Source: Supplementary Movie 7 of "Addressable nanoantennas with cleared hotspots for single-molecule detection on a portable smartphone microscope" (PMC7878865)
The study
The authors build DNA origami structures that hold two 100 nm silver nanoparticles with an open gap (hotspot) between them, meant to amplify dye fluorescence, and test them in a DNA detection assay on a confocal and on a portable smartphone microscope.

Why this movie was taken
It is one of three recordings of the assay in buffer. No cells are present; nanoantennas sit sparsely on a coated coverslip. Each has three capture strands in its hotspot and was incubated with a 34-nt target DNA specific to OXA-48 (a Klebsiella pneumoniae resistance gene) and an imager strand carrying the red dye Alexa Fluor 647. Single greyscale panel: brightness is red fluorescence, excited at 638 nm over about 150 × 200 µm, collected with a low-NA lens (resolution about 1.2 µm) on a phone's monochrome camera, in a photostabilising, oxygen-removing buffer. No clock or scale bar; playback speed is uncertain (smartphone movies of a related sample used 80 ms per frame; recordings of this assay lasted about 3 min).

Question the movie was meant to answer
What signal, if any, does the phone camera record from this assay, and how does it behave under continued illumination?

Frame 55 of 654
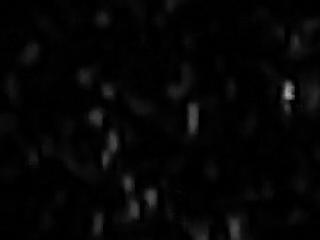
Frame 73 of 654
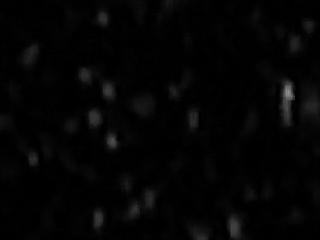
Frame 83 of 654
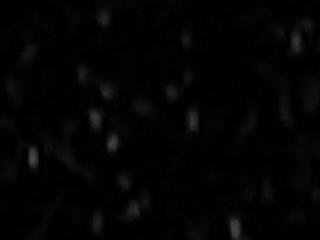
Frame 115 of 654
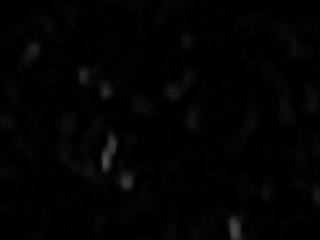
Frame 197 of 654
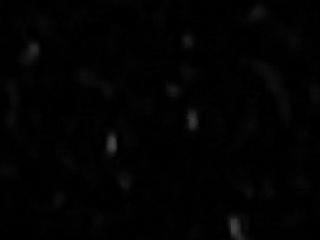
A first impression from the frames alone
Strong emitter returns to its old site after nearly 490 dark frames, then outlasts its first bright period. Frames: the antenna is bright from frame 1, at background by frame 55, faint at 541, at about 90% of its old level by 543, still bright at 651 and dark at 653. Its second bright period (about 110 frames) is roughly twice the first (about 54), with no progressive dimming apparent in the sampled frames. Inference: there are three candidates. The same Alexa Fluor 647 may have returned from a long protective dark state. A second imager on another of the three capture strands may have been dark from the start. A fresh imager may have bound. The near-identical brightness favours the same dye or the same capture position. A different strand or dye orientation would probably be enhanced differently, but this is not decisive. If it is the same dye, an assay that scores disappearance as bleaching would miscount it.

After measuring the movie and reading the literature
Single-molecule spot returns after long darkness; already plotted
One bright spot (1 of 41 in this movie) switched off for about 39 seconds and came back at the same place and nearly the same brightness; this is probably a long dye blink, and the authors already plot what appears to be this very trace in their supplement.

Which molecule relit cannot be tested with these movies: there is no polarisation, second colour, reactivation pulse or mid-recording wash. What follows separates the event, which is seen, from its cause, which is inferred.

The event is real. The spot is bright to frame 53, at background from 55 to 539, full at 543 and gone at 653. Darkness is 1.4% of the first level, and the return is at 0.88 of the integrated signal and 0.93 of the peak, without a dimming trend. Its centre shifts about 0.3 pixel, within drift. The rest of the field is continuous, with no repeated frames or clipping. It is 1 of 41 spots in this movie.

It repeats. Clean returns after more than 200 dark frames occur in 6 of 193 Alexa 647 spots, and in 4 of 5 other movies; the ATTO 647N movie shows only fast flicker. These counts come from a loose detector checked on plotted traces; a stricter one missed visible cases.

The most useful comparison is Movie 1, with one Alexa 647 per antenna by design. One of 35 spots is dark for about 710 frames and returns at 0.83, so spare imagers are not required. Together with six washes, this makes recovery of the same dye the best reading, about 70%. Three measurements weaken it. In antennas that darken in two steps, the steps match this well in 8 of 43 cases, so brightness does not identify the dye. In the single-dye movie, 14 of 35 spots also segment into two steps, so it is not a perfect one-emitter control. And one spot here and one in Movie 5 start dark. A second, initially dark imager remains at about 20%. The longer second period means little, as the recording truncates the first.

The paper already contains it. Supplementary Fig. 12b, trace 2, switches at 4.2, 42.9 and 51.7 s, with a deep dip at 47.9 s; the movie gives 4.3, 43.3, 52.1 and 48.4 s at 80 ms per frame. The panel does not name its movie and I could not find its trace 1 here, but the agreement of switches and dips makes the identification very likely. Fig. 3e shows the same behaviour in the single-dye sample and its caption names long-time blinking; Supplementary Figs 7, 9 and 13 show other gaps and returns. Long off-states of this dye class are known in thiol buffer; the chemistry in this buffer is untested.

A possible effect on bleaching-step counts (Supplementary Fig. 14) is left open; I did not recount steps. The finding is real, ordinary and already plotted.

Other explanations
1. A second imager in the same antenna, dark until frame 541: about 20%. For: about 30% of smartphone traces have two and about 8% three bleaching steps; a spot here (267,149) first lights at 505; step heights match in 8 of 43 two-step antennas. Against: 35 of 43 do not match; the single-dye sample shows the return too. It still needs a long dark state.
2. Fresh imager or imager-target binding: about 7%. For: late-starting spots, 1 of 41 here and 1 of 50 in Movie 5. Against: six washes, sealed chamber; Movie 1 needs no binding.
3. Neighbouring antenna or moving aggregate: about 2%. Against: shift within error; aggregates are few and dim and do not vanish.
4. Acquisition artefact: <1%. Against: field continuous; authors' own transient shows it.

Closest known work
PMC7878865 (source, opened): nearest; plots apparently this trace and names long-time blinking in the single-dye sample. Nothing about the event is left as new.
PMC9884076 (passages opened): long-lasting carbocyanine off-states, thermal lifetimes 262-623 s in thiol buffer. Same dye class; but no thiol is listed in the ROXS recipe here, so the mechanism cannot be transferred.
PMC12510279 (passages opened): later NACHOS reader uses blinking to recognise single molecules; no matching long-gap trace in those passages.
PMC9916991 (abstract only): Cy5 photo-isomer blinking; does not establish gaps of tens of seconds.

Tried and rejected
- Splice, duplicates, saturation, global laser or focus change: rejected.
- Displaced neighbour: within drift error.
- Brightness as proof of the same dye: rejected; 8 of 43 two-step antennas and 16% of random antenna pairs match as well.
- 'Second period outlasts first': no weight. The first is cut off by the recording start, and in Movies 1 and 6 the second is shorter.
- Movie 4 as a repeat: withdrawn, fast flicker.
- Stricter automatic return detector: failed its positive control, missing visible returns in Movies 1, 5, 6 and one in 8; counts rest on the loose detector plus plotted traces.
- Searches for gaps of this length for Alexa 647 in ROXS: no direct match.

